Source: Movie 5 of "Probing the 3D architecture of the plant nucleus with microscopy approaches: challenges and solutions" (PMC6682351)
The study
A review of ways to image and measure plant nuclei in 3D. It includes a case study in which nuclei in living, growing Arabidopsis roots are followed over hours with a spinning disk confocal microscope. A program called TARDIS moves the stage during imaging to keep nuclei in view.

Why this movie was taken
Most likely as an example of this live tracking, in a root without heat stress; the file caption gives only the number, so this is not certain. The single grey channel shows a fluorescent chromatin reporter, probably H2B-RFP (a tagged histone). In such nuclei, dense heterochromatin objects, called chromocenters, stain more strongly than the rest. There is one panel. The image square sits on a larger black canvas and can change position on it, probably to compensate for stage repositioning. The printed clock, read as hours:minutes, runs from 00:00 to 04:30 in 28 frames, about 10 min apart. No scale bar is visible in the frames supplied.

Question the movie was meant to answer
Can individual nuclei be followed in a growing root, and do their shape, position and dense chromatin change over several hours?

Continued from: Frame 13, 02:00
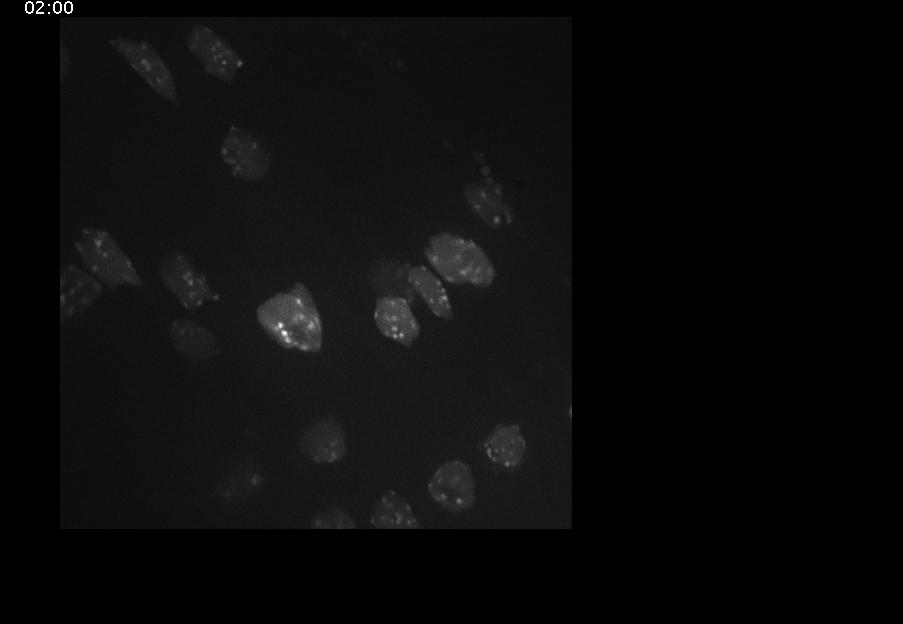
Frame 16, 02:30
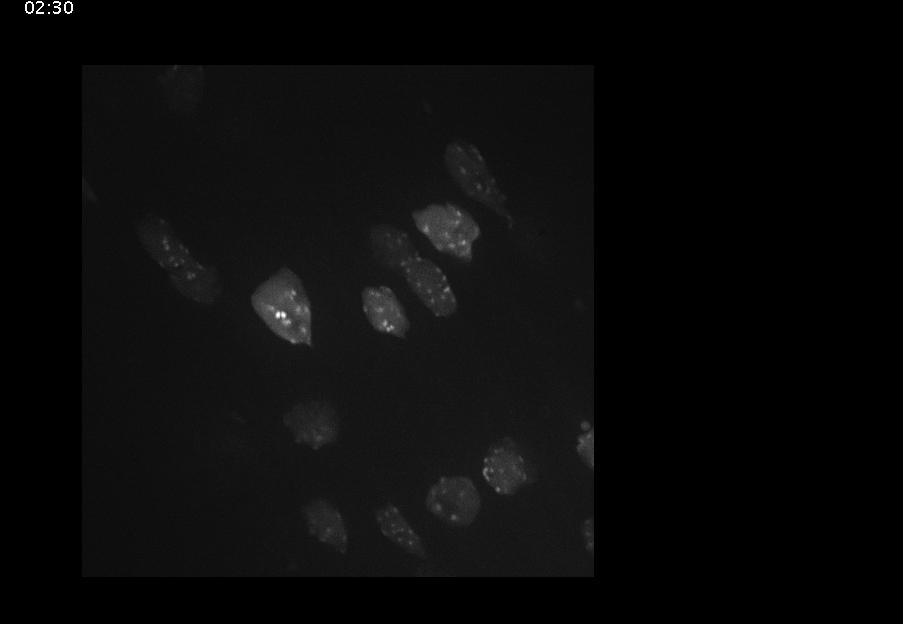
The root cells remain in interphase while the tissue keeps lengthening along one axis, by roughly a quarter in 30 min, and its clockwise turn dies away. Relative to the brightest nucleus, the upper nuclei and left pair move up, most lower ones sink, and the nearest neighbour to the right hardly moves. Cells at the fastest part of the Arabidopsis elongation zone expand 30–50% per hour in other work (PMC10671601), so growth probably accounts for most of this. Tilt still contributes: the left pair comes to overlap, and the cluster's dim inner nucleus reveals chromocenters.

The brightest nucleus keeps a tapered lower end for about 20 min, longer than its earlier tips, so sustained tension, probably cytoskeletal, is plausible there. Its brightest chromocenters move inward from the edge, by rotation or reshaping. The cluster's large nucleus becomes angular then indented, while the round lower nucleus stays smooth and keeps its chromocenter pair, and the one beside it keeps its arc of edge spots.

The cluster's outer nucleus, intact and elongated, ends in a thin tail; the row of small bodies near it was gone by 02:10.

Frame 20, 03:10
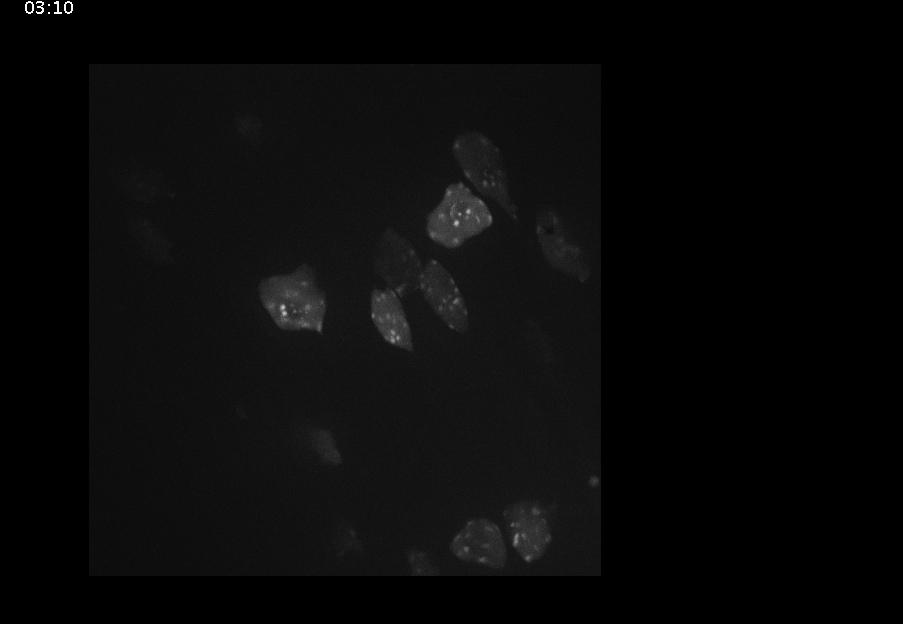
The root cells remain in interphase while the tissue lengthens by about another quarter, carrying nuclei below the brightest one away from it, fastest between 02:50 and 03:00. The two chromocenter-rich lower nuclei gain about a fifth in distance, yet the upper-right cluster holds its spacing. Uneven elongation would do this, but the left pair and the nucleus below the brightest one fade, so tilt or a shift in depth contributes.

Nuclei are now taking on the long form too. The small sharp nucleus beside the brightest, nearly round at first, has been about twice as long as wide since 02:40 and lies along the axis of stretch. In other work nuclei are round in the root meristem and become spindle-shaped as cells differentiate (PMC8222917).

The cluster's outer nucleus keeps a tapered tail. A thin body just beyond the tail seemed joined to it at 03:00 but now broadens into a separate nucleus with a dark pocket, perhaps a nucleolus; nothing suggests division.

The brightest nucleus blunted its tapered end by 02:50, was notched at 03:00 and is now blocky, so tension there was not sustained. The round lower nucleus, long smooth, becomes triangular and its chromocenter pair is harder to distinguish, while its neighbour elongates but keeps its edge arc.

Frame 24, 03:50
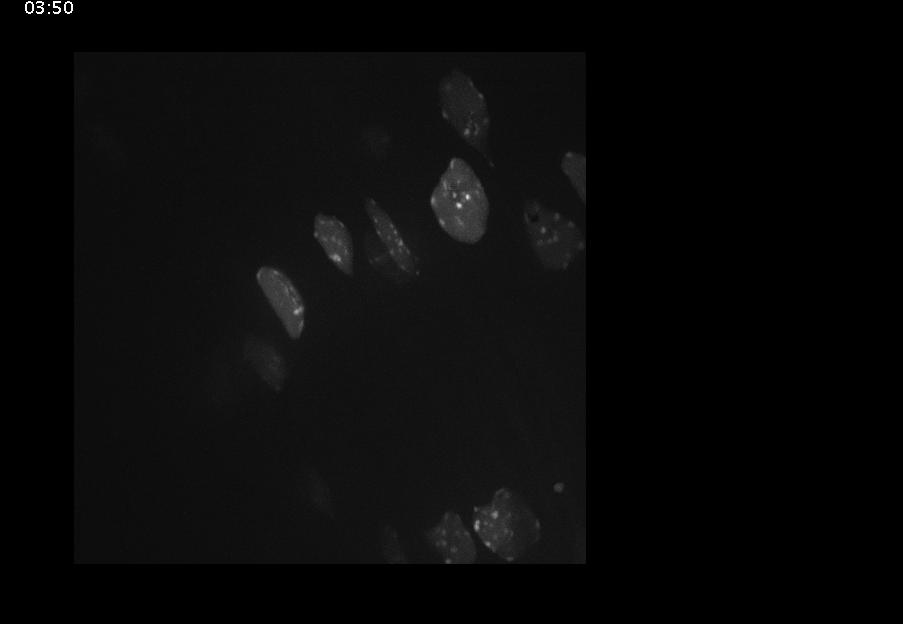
The root cells remain in interphase, and two sets of nuclei now slide past each other along the axis of elongation. The brightest nucleus, the cluster's large one and the two lower ones nearly keep their spacing, while the narrow nuclei and the blurred nucleus below keep theirs as a second set. Between 03:10 and 03:50, and mostly by 03:40, the narrow set shifts up and leftward past the brightest nucleus by about one nuclear length. The middle narrow nucleus passes over the dim inner one, which reappears on its other side. Neighbouring cell files or layers elongating unequally would explain a slide in this direction better than rolling, which should carry nuclei across the axis, or than independent migration.

The brightest nucleus becomes pointed, notched, lobed, then by 03:50 a slim, smooth oval. Its bright pair gathers at the lower tip, then lies along one edge. Local force may deform it, but the abrupt final narrowing could be an edge-on turn or new section. The large nucleus rounds out, keeping its central chromocenters near a dark pocket, probably the nucleolus. A small compact body near the lower nuclei stays unchanged, offering no sign of division.

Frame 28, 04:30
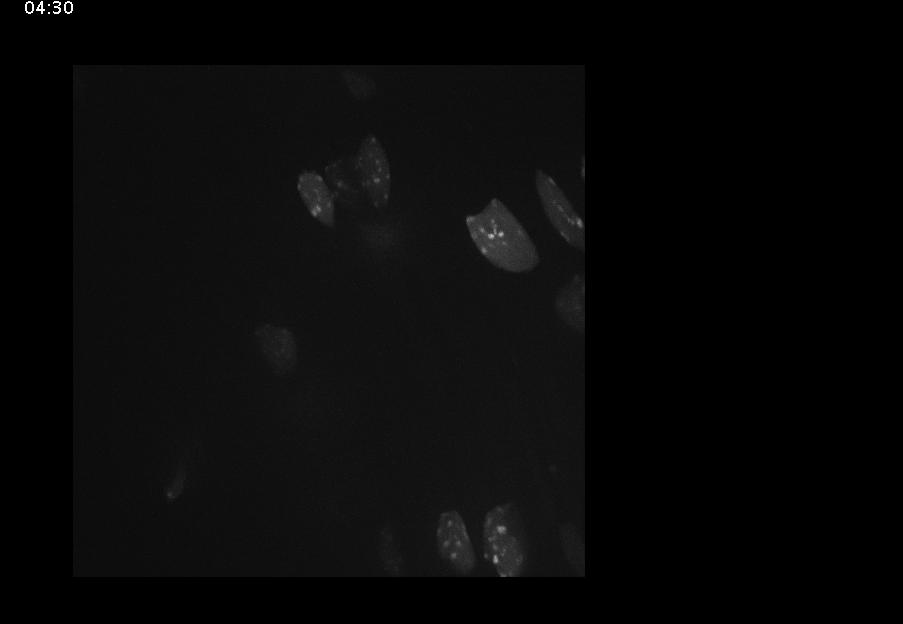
The root cells remain in interphase to the end, and the brightest nucleus is finally lost. Its pair of chromocenters stays recognisable until 04:10, when it becomes a curved, tapered body. By 04:20 the sharp nucleus there lies about one nuclear length lower, over the blurred one, with a lumpy outline and no bright pair; the nearest narrow nuclei hardly move. If it is the same nucleus, it moved in the direction in which its layer had already slid past the narrow nuclei, so further layer shear is at least as likely as actin-driven migration. By 04:30 only a faint, broad blur remains slightly farther on, as expected of a nucleus leaving the focal plane. The distant sliver with a bright tip lies nearer a dim nucleus already visible at 04:10 and is probably that one.

Meanwhile the upper-right cluster separates from the narrow nuclei, mostly after 04:10, while the dim inner nucleus slips further up between them, again suggesting layers shearing. The cluster's large nucleus smooths, then becomes notched between two corners, yet keeps its central chromocenters. The lower nucleus that stayed round until about 03:00 is now twice as long as wide. Nuclei can therefore be followed for hours, though not indefinitely, and heterochromatin outlasts most changes of shape. The small compact body fades, its identity unresolved.

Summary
The living Arabidopsis root cells stay in interphase throughout: no nucleus shows condensed mitotic chromosomes, although a companion movie of a root tip at the same interval resolves them clearly. Their chromatin, probably marked by H2B-RFP, remains organised as dense chromocenters, many at the nuclear edge, within weaker-staining euchromatin. The tissue is almost still until 00:10, then lengthens about 5% every 10 min along one axis, from the crowded, rounder nuclei to the sparser ones, with little change across it: nuclear spacing grows about 85% by 02:00. That is roughly 34% per hour, within the 30–50% per hour known for the fastest part of the elongation zone (PMC10671601). Files moving at different speeds, or bending, add a clockwise turn of about 20° by 02:00, after which it dies away. Brief local reversals, and nuclei appearing or fading, suggest some rocking or tilt in depth as well. Individual nuclei become notched, pointed or tapered and often recover within 10–20 min, through local cytoskeletal or vacuolar forces, changing optical sections or both. Beneath these fluctuations the nuclei elongate lastingly, and by 03:50 layers or files slide past each other along the same axis. The brightest nucleus, recognisable until 04:10, is then lost from focus.

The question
The movie answers partly. Individual nuclei can be followed in this growing root for about four hours: the brightest nucleus is identifiable from 00:00 to 04:10, though others leave the field. Relative nuclear position clearly changes (00:20, 00:50, 02:00, 03:50), mostly as directional elongation, which stage repositioning cannot produce; depth shifts add to it. Shape also changes: typical length-to-width ratio rises from about 1.2 in the first 20 min to about 2.0 after 04:00, besides the reversible distortions (00:50, 01:30, 02:00), although the movie cannot establish full 3D shape. Chromocenters persist as discrete bodies while their arrangement shifts. Lasting reorganisation or changes in heterochromatin amount are not shown, because rotation, focus and unequal fading could mimic them: the brightest nucleus loses about half its signal by 03:00 while a close neighbour loses under a tenth.

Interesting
1. Nuclei become spindle-shaped in sequence, aligned with the stretch. Those on the sparse side lengthen first (by 01:20), the narrow nuclei near the brightest next (02:00–03:00) and a round one nearer the crowded side last (after 03:30). Nuclei in other work are round in the meristem and spindle-shaped in older root cells, and stay round without myosin XI-i, CRWN1 or LINC-complex proteins (PMC8222917). Nuclear shape may follow cell elongation (moderate confidence; turning edge-on could contribute). Imaging plasma membrane and chromatin in 3D, with growth inhibited or in these mutants, would test this.

2. Chromocenters sit at the tips of projections. The sharp left-hand nucleus carries one on its tail from 01:40 to 02:00, having held one at that corner by 01:10, and two lower nuclei do at 01:30. Envelope-tethered heterochromatin could be dragged along, or could mark where force acts (low to moderate confidence). An envelope marker, *crwn* or LINC-complex mutants, and actin or myosin disruption would help separate these.

3. Two sets of nuclei slide past each other by about one nuclear length between 03:10 and 03:50, along the growth axis. The brightest nucleus appears to make a similar jump at 04:20. Unequal elongation of neighbouring files or layers could do this, but nuclear migration or, at 04:20, mistaken identity is possible (low to moderate confidence). A cell-wall or membrane marker with faster z-stacks would separate wall movement from nuclear migration, and a *myosin XI-i* mutant would test the latter.

